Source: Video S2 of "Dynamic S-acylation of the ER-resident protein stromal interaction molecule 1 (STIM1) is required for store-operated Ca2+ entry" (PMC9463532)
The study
The authors test whether a lipid modification (S-acylation) of the ER calcium sensor STIM1 matters for its work with the plasma membrane calcium channel Orai1. They compare normal STIM1 with C437S, which lacks the candidate cysteine.

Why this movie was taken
TIRF imaging (fluorescence near the coverslip) of HEK293 cells lacking STIM1 and STIM2, transfected with Orai1 (green) and STIM1-mRFP (red); overlap looks yellow. Thapsigargin (TG) empties ER calcium stores. Unsure: by number this should be the Orai1-YFP set (TG only, probably C437S), but the printed "TG Ca+2 addback" label fits the Orai1-GCaMP6f set, where TG is added in calcium-free medium at 1 min, then TG with 1 mM calcium after about 8 min. If so, green brightness also reports calcium entering through Orai1. Whether STIM1 is normal or C437S is not labelled. The clock runs 0 to 13.00 "sec", almost certainly minutes; that protocol images every 5 s. Scale bar 10 µm.

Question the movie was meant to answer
Do the distribution, overlap and brightness of Orai1 and STIM1 change during these treatments, and when?

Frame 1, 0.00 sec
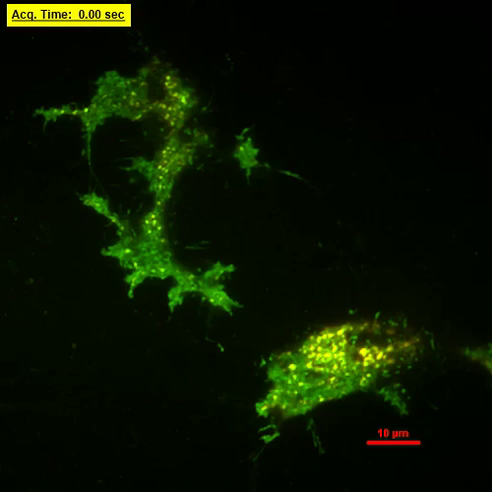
STIM1 spans the ER membrane and senses calcium in the ER lumen, while Orai1 forms calcium channels in the plasma membrane. From other work, when ER stores empty, STIM1 loses its bound calcium, oligomerises, extends toward ER-plasma membrane junctions, and traps and opens Orai1 there, so calcium enters and the stores can refill. Thapsigargin will force this by blocking the SERCA pump, letting ER calcium leak out unreplaced. The test is how well this STIM1, normal or C437S, then gathers Orai1.

These cells do not start from a fully resting state. Orai1 is spread through the adherent membrane and out into thin protrusions, as expected of a free plasma membrane channel, yet STIM1 and Orai1 already share many puncta. They are dense and bright in the larger cell near the scale bar, and smaller and sparser along the elongated neighbouring cells, whose protrusions carry mostly Orai1 with little STIM1. So some junctions are already occupied before the scheduled drug addition, probably because of overexpression or partly depleted stores, with expression differing between cells. Overlap at this resolution shows the proteins sharing a junction, not binding or open channels. Further recruitment should therefore appear as new or brighter puncta drawing on the diffuse Orai1.

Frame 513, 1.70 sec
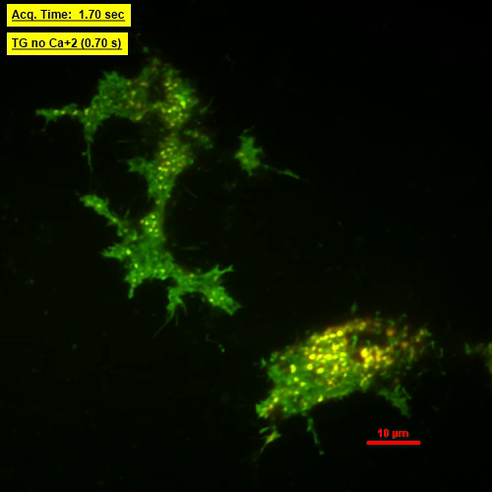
Thapsigargin in calcium-free medium is labelled from 0.70, but the cells' response up to 1.70 is small, and the drug may have reached them only near 1.40. Focus does not change at 0.70 and drops sharply at 1.40, as it does when solution is changed in the paper's other recordings. The clock also advances exactly 0.1 with each image, probably about 5 s apart, so 1.70 is about 50 s after the label but only about 15 s after that disturbance.

In the larger cell, STIM1 becomes more evident toward the thinner side facing away from the elongated cells, but this creeps up from the start, before 1.40. Some of it is therefore probably slow STIM1 arrival at junctions in cells with partly active STIM1, with store loss just beginning and soft focus blurring the rest. Existing puncta persist, and the elongated cells keep diffuse Orai1 in their protrusions, so large-scale trapping has not occurred.

Diffuse Orai1 signal in the larger cell stays level through the disturbance. If Orai1 carries GCaMP6f, the starting puncta were passing little calcium, or the medium already lacked it. Without external calcium, this cannot show whether channels are closed.

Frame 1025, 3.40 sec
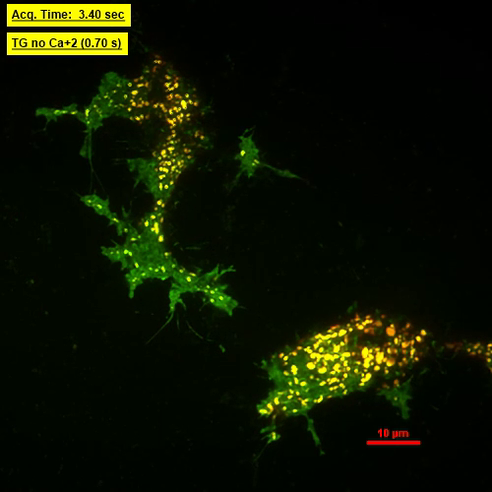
STIM1 is now clearly responding to store depletion, gathering at ER-plasma membrane junctions across all the cells. The strong gain begins around 2.00 and is steady up to 3.40, about 2 minutes after thapsigargin at roughly 5 s per image, which fits a slow passive ER leak. Refocusing just after 1.70 sharpened the puncta, but their later growth goes beyond that.

In the larger cell, many puncta stay in place as they brighten and enlarge, so existing junctions are probably loading more STIM1 or widening. STIM1 also builds up in the elongated cells, in the small isolated patch and in the cell beyond the larger one, where it was scarce. Puncta on the larger cell's thinner side and in the upper elongated cell are STIM1-rich relative to Orai1 signal.

Diffuse Orai1 signal fades around these clusters but largely persists in protrusions. That fits trapping, though bleaching or, with GCaMP6f, falling calcium could contribute. This STIM1 can therefore cluster, but channel opening remains untested without external calcium.

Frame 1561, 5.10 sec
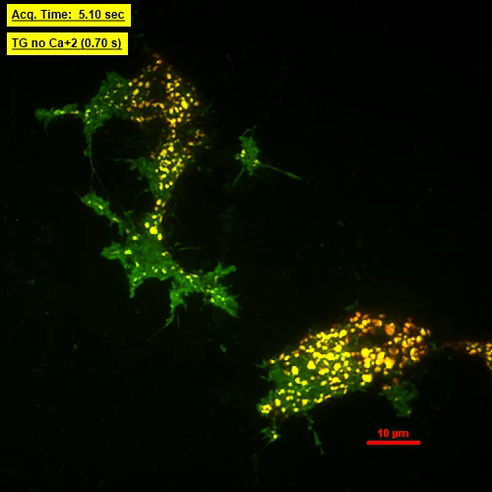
STIM1 is still accumulating at ER-plasma membrane junctions, but more gradually, as expected if the stores are now largely drained and most available junctions are occupied. In the larger cell, the main gain is on its thinner side and outer margin, where STIM1-rich puncta become denser. Elsewhere, established puncta mostly hold their positions while some grow broader and rounder, including one at the cell's lower edge and those in the narrow neck of the elongated cells. Junctions are therefore probably widening or merging with close neighbours more than forming anew.

Diffuse Orai1 signal keeps fading slowly between puncta and in the protrusions of the larger and upper elongated cells, but it holds in the STIM1-poor arms of the lower elongated cell. Bleaching or low calcium alone should have dimmed those arms too, so Orai1 is probably draining into junctions where STIM1 is plentiful, with bleaching a smaller contributor. Many puncta on the thinner side remain STIM1-rich, so Orai1 has not visibly caught up there, perhaps because that region holds little of it. Calcium is still absent, so channel opening remains untested.

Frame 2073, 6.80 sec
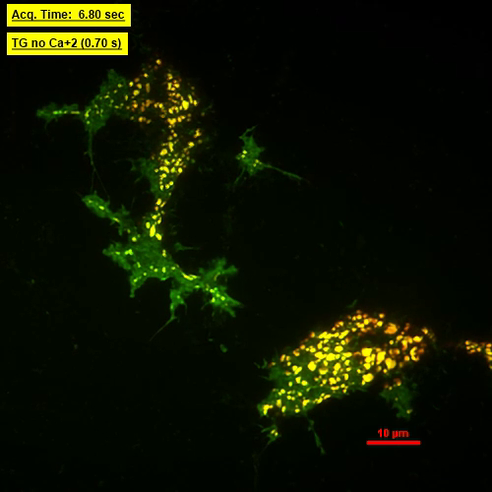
The STIM1-Orai1 junctions have nearly reached a steady state, with little net change in STIM1 over this interval. About 4.5 to 5 minutes after thapsigargin, at roughly 5 s per image, most puncta in the larger cell hold their positions, which suggests that depleted stores are keeping STIM1 anchored there. Some junctions still remodel: the ring-like cluster at the cell's lower tip becomes more compact, and puncta in the lower elongated cell's arm form a more continuous streak, probably as neighbouring contacts merge. The tip of the arm in the cell beyond draws back or lifts away from the larger cell.

On the larger cell's thinner side, STIM1-rich puncta shift modestly toward a more equal STIM1-Orai1 signal. Orai1 rises in them while STIM1 does not fall, so bleaching of mRFP is not the cause; Orai1 is probably still diffusing in from the surrounding membrane. The upper elongated cell keeps its STIM1-Orai1 balance. With calcium still absent, channel opening remains untested.

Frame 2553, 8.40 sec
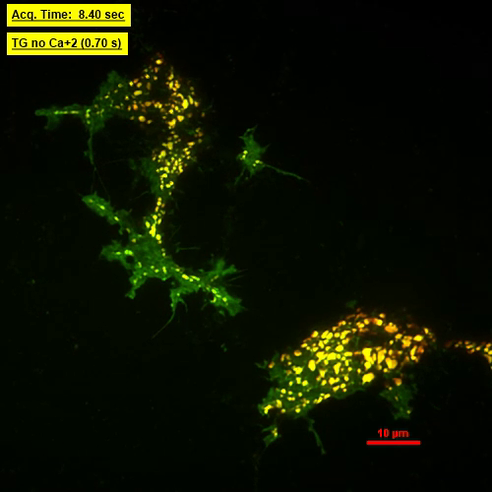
The STIM1-Orai1 junctions are holding at a plateau, now by slow remodelling rather than net recruitment, as expected while thapsigargin keeps the stores empty and STIM1 active. In the larger cell, most puncta stay in place. On its thinner side several become broader, but the STIM1-Orai1 balance no longer shifts, so Orai1 trapping there has probably levelled off too. One STIM1-rich punctum near its lower protrusion strengthens.

Junctions are not fixed everywhere. In the cell beyond, the row of puncta extends toward the larger cell again after its earlier withdrawal, so ER there is probably renewing contacts or the arm is settling back onto the coverslip. In the upper elongated cell, some puncta shrink or change shape, so contacts probably turn over or shift in height.

The lower elongated cell's edge also changes shape, with fine protrusions. Orai1 shows no general brightening, and calcium has not yet been restored, so this plateau shows persistent clustering, not channel opening.

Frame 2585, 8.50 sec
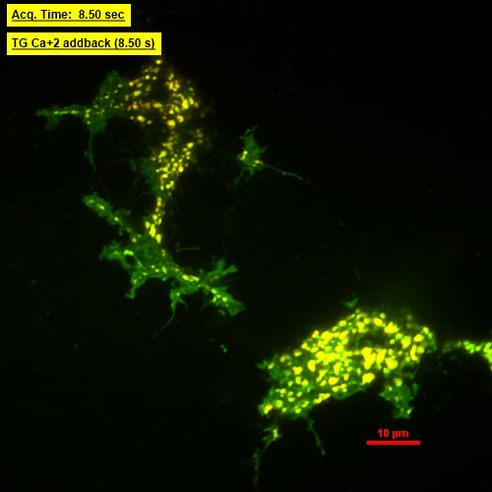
Calcium is now probably entering the larger cell and the cell beyond it through Orai1 channels that STIM1 had already gathered and opened. Between one image and the next, as calcium returns, Orai1 signal jumps in their puncta, the membrane between them and the larger cell's protrusions, while the puncta keep their positions. The clock counts images and may hide a pause for the solution change, about 20 s in the paper's companion recording, so the true rise time is uncertain. Redistribution of Orai1 would still not brighten clusters and surroundings together so fast. This strongly favours the GCaMP6f-tagged channel, reporting local calcium.

The elongated cells and the isolated patch have not clearly brightened, although they hold shared puncta. Calcium may be reaching them later, or their channels may be less active. A slight focus change softens the image, but would not selectively brighten two cells.

Puncta I called STIM1-rich on the larger cell's thinner side and in the cell beyond now show strong Orai1 signal, so Orai1 was probably already there, reported dimly in low calcium.

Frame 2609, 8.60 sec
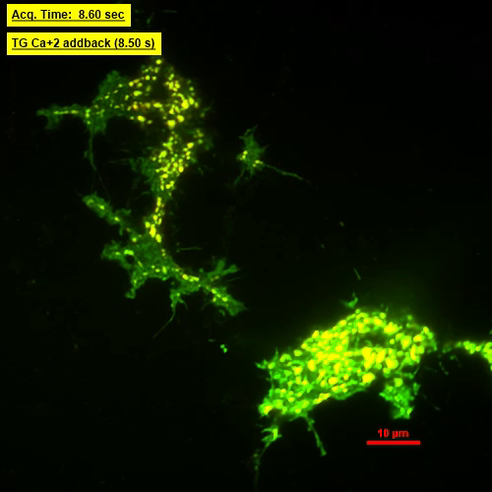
Calcium influx is spreading from the STIM1-Orai1 junctions through the larger cell. In the next image, probably about 5 s later, the gain in Orai1 signal is strongest in the membrane between puncta and in the protrusions, while the puncta, already near the display's limit, stay in place. Calcium entering at junctions is probably diffusing to unclustered Orai1-GCaMP6f, so bright membrane between puncta need not mean open channels there. Much Orai1 evidently remained outside the clusters, so its earlier fading probably reflected low calcium as well as any trapping.

The upper elongated cell now responds too: its STIM1-rich puncta gain Orai1 signal without moving, so Orai1 was probably there already. The lower elongated cell and isolated patch, rich in Orai1 but poor in STIM1, still barely brighten. That fits other work indicating that STIM1 must bind all six Orai1 subunits for full opening (PMC7958290), though later calcium arrival remains possible.

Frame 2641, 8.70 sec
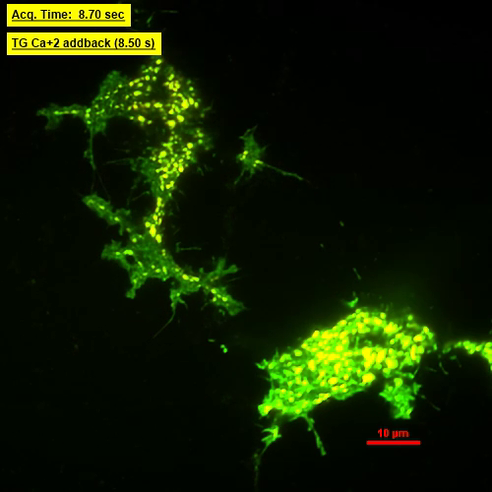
Calcium entry is now building in all the remaining cells, while the larger cell's response continues at a slower pace. In the upper elongated cell, puncta that were still STIM1-rich in the body and neck gain Orai1 signal in place and move past an equal mix. Since they neither move nor multiply, the likely cause is calcium reaching Orai1-GCaMP6f already at those junctions. This lag of about one image, probably 5 s, behind the larger cell could reflect fewer active channels or slower solution exchange.

In the larger cell, Orai1 signal rises a little further between puncta and in the lower protrusion, consistent with calcium continuing to spread from the junctions. Its puncta are too near the display limit to show whether influx there is still rising.

The lower elongated cell and isolated patch are now responding as well. Orai1 signal is up by roughly a quarter since 8.40, in puncta and, more in step with calcium than with focus, in the membrane between them. Focus is unchanged since 8.50, so this is probably late calcium entry. The smaller response still fits too little STIM1 per Orai1, but does not prove it.

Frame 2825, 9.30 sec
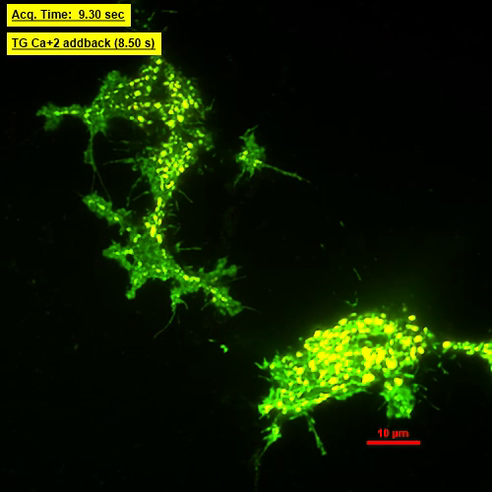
Calcium entry in the larger cell has moved past its rapid rise, and its signal is now drawing back toward the STIM1-Orai1 junctions. By 9.30, eight images or about 40 s after calcium returned, Orai1 signal between puncta has eased slightly from a peak near 8.80, and the lower protrusion has stopped brightening, while the puncta stay bright and in place. Plasma membrane pumps, mitochondrial uptake or calcium-dependent channel inactivation could lower calcium away from the junctions; SERCA should still be blocked. A few puncta at the margin facing the cell beyond, and in that cell's arm, become rounder and more STIM1-rich, so contacts there are probably still growing.

The upper elongated cell continues to gain Orai1 signal in its existing puncta and around them, to about twice its diffuse level before calcium. The lower elongated cell and isolated patch also keep brightening, including between puncta, by more than half. They are therefore slower and weaker responders than the larger cell, whose diffuse signal more than tripled. Low STIM1 relative to Orai1 remains a plausible reason.

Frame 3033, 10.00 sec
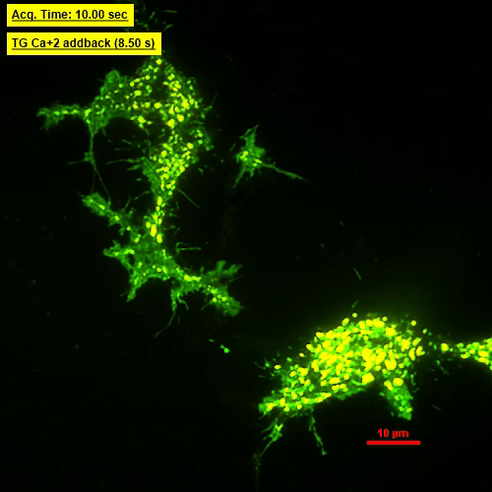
The larger cell is shifting from broad calcium elevation to calcium signal concentrated at STIM1-Orai1 junctions, while its edges pull in. By 10.00, about 75 s after calcium returned at roughly 5 s per image, Orai1 signal has fallen steadily between puncta, most clearly at the end nearest the elongated cells. Rounder clusters carrying both proteins now stand out there. Calcium clearance or partial channel inactivation probably explains the dimming. The area rich in STIM1 grows slightly in the larger cell, so junctions may still be loading, though refocusing could add to this. Continued clustering makes sense because thapsigargin prevents refilling, leaving STIM1 active despite calcium entry.

That end's margin recedes and the lower protrusion narrows, gaining a few shared puncta near its tip; the footprint shrinks by about 7%. The elongated cells' edges also become more angular, with thin fibres exposed. Calcium-driven actomyosin contraction could do this, though loosening adhesion is possible. In the cell beyond, the puncta-filled arm broadens. Diffuse Orai1 signal eases slightly in the lower elongated cell and levels off in the upper one, so their rises have probably peaked.

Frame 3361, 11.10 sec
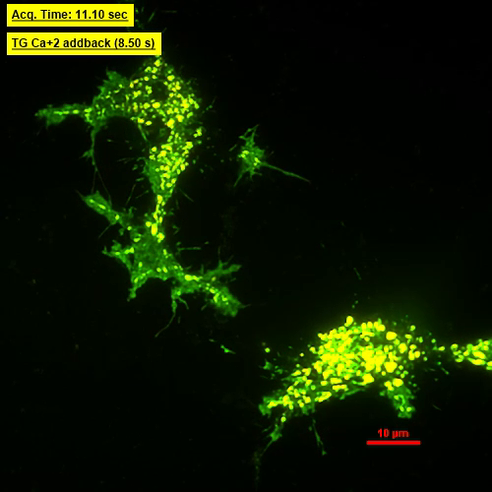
The larger cell's STIM1-Orai1 junctions persist and crowd together while the retraction of its margins slows, a little over 2 minutes after calcium returned at roughly 5 s per image. Its edge recedes only slightly further at the end facing the elongated cells and on the side facing the cell beyond, leaving small Orai1-bearing remnants and thin fibres. The cell beyond also pulls back its arm, widening the gap between them. Calcium-driven actomyosin contraction remains the likeliest cause, though weakening adhesion would look similar.

Neighbouring clusters in the larger cell's centre increasingly run together, and one at its upper margin enlarges; distinct STIM1 clusters become about a fifth fewer and correspondingly larger, with little change in total STIM1 area. Merging or crowding of existing junctions is therefore more likely than loading of more STIM1.

In the elongated cells, diffuse Orai1 signal keeps falling while shared puncta stay bright, and the upper cell loses membrane beside its neck. Calcium clearance or partial channel inactivation fits, but bleaching and lifting of membrane from the coverslip probably contribute. STIM1 shows no sign of releasing Orai1, as expected with SERCA blocked.

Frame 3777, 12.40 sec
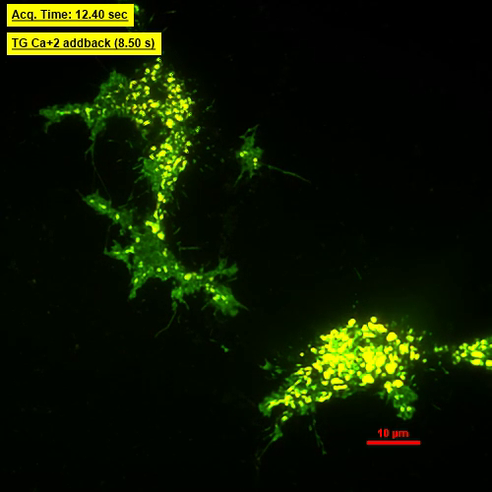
The STIM1-Orai1 junctions remain assembled a little over 3 minutes after calcium returned, at roughly 5 s per image, while the calcium-dependent part of the Orai1 signal is probably still declining. In the upper elongated cell, diffuse Orai1 signal gradually falls and the balance in many persistent puncta moves back toward STIM1, partly reversing their shift after calcium addback. Channel inactivation or calcium clearance would lower Orai1-GCaMP6f brightness without dispersing the clusters; bleaching of GCaMP6f could contribute, but faster mRFP bleaching would push the balance the other way. In the isolated patch, diffuse signal is back near its level before calcium, while the larger cell's stays well above.

In the larger cell, dimmer gaps open between clusters, and several in the centre and along the lower edge become broader and rounder. Its outline changes little, so this slow coarsening probably reflects neighbouring junctions merging more than the footprint shrinking. Retraction is clearer in the upper elongated cell, whose margin facing the isolated patch slowly pulls in, leaving small Orai1-bearing remnants. Sustained clustering still fits stores that thapsigargin keeps from refilling.

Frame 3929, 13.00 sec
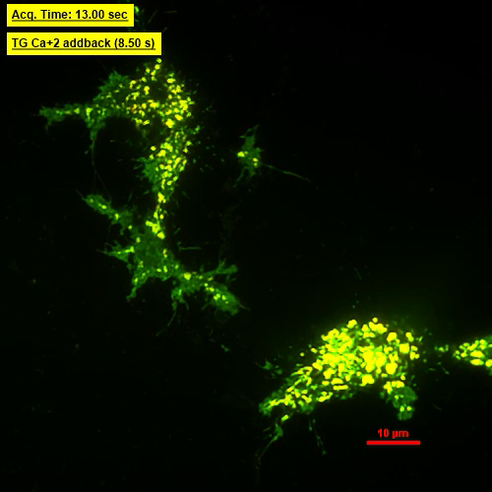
The STIM1-Orai1 junctions end the movie still assembled, just under 4 minutes after calcium returned at roughly 5 s per image, as expected while thapsigargin keeps the stores from refilling. Most puncta in the elongated cells hold their places while Orai1 signal around them dims a little more, including in the fine fibre between the two cells; in the lower cell and the isolated patch it falls below its level before calcium, so bleaching or lifting membrane must now contribute beyond calcium clearance or channel inactivation. In the larger cell, clusters and outline barely change, so coarsening has nearly stopped.

Across the movie, clustering and calcium signal separate in time: STIM1 gathered over minutes after store depletion, whereas Orai1 signal jumped between successive images at calcium addback and later eased without the clusters dispersing. This STIM1 can therefore cluster with Orai1 and probably supports calcium entry. In the companion recording with the same protocol (Video S4), addback raised diffuse Orai1 signal by no more than about 40%, against more than threefold here. Since other work reports that C437S reduces puncta and calcium entry (PMC10758431), this is probably normal STIM1, but neither movie is labelled and expression differs.

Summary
STIM1 senses calcium in the ER lumen; when stores empty, it gathers at ER-plasma membrane junctions, where other work shows it traps and opens Orai1. At 0.00 these cells already shared some puncta, with much Orai1 still diffuse. Thapsigargin in calcium-free medium is labelled from 0.70, though a focus disturbance suggests it arrived near 1.40. STIM1 then accumulated at junctions, strongly from about 2.00 to 3.40, and plateaued by about 6.80. Puncta mostly brightened and broadened in place while diffuse Orai1 signal faded, least in the STIM1-poor arms of the lower elongated cell. When calcium returned (8.50), Orai1 signal jumped between successive images in the larger cell and the cell beyond, in both puncta and the membrane between them. That is too fast and widespread for recruitment, so it probably reports calcium entry through Orai1-GCaMP6f. The elongated cells and isolated patch followed one to a few images later (each probably about 5 s) and more weakly. The larger cell's diffuse signal peaked near 8.80 and then eased. Cell margins drew in, mainly from 9.30 to 10.00, and clusters persisted and coarsened until about 12.40, as expected while SERCA stays blocked and stores cannot refill.

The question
Distribution, overlap and brightness all change, so the movie answers the question clearly for order but only partly for mechanism. STIM1 clustering and its overlap with Orai1 rise over minutes after thapsigargin (0.00 against 3.40 and 5.10) and then level off (6.80 to 8.40). Orai1 brightness jumps after calcium addback (8.40 against 8.50 and 8.60), then diffuse signal declines to 13.00 without clusters dispersing. The clock counts images, not true time, and may hide pauses for solution changes. True Orai1 recruitment is less certain, because low calcium would dim a GCaMP6f tag and bleaching could add to the fading. The companion movie with the same protocol (Video S4) shows a much weaker addback response, at most about 40% against more than threefold in diffuse Orai1 signal. With other work reporting that C437S reduces puncta and calcium entry (PMC10758431), this is probably normal STIM1. One unlabelled movie of each, with different expression, cannot prove that S-acylation matters.

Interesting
1. Calcium responses differ between cells. The larger cell's diffuse Orai1 signal more than triples, the upper elongated cell's doubles, and the STIM1-poor lower elongated cell's rises by about half, slightly later. Too few STIM1 molecules per Orai1 could leave channels closed, but the larger and upper cells had similar STIM1-Orai1 balance before addback, so this cannot be the whole cause. Sure of the difference, unsure of the cause, since solution exchange may vary. Test: plot response against the STIM1:Orai1 ratio and total expression across many cells, with a separate calcium dye.

2. Margins pull in after addback, mostly between 9.30 and 10.00 in the larger cell, leaving Orai1-bearing remnants. Calcium entry may drive actomyosin contraction. Sure of the retraction, unsure of the cause; weakened adhesion or phototoxicity could do it. Test: block Orai1 or myosin II, and image cells without addback.

3. Clusters coarsen after the larger cell's outline has nearly stabilised (10.00 to 12.40), becoming fewer and larger with little change in total STIM1 area. Neighbouring junctions may merge, perhaps altering local calcium signalling. Moderately sure, because bright signal near the display limit can exaggerate size. Test: unsaturated super-resolution imaging with an independent junction marker, followed by electron microscopy.

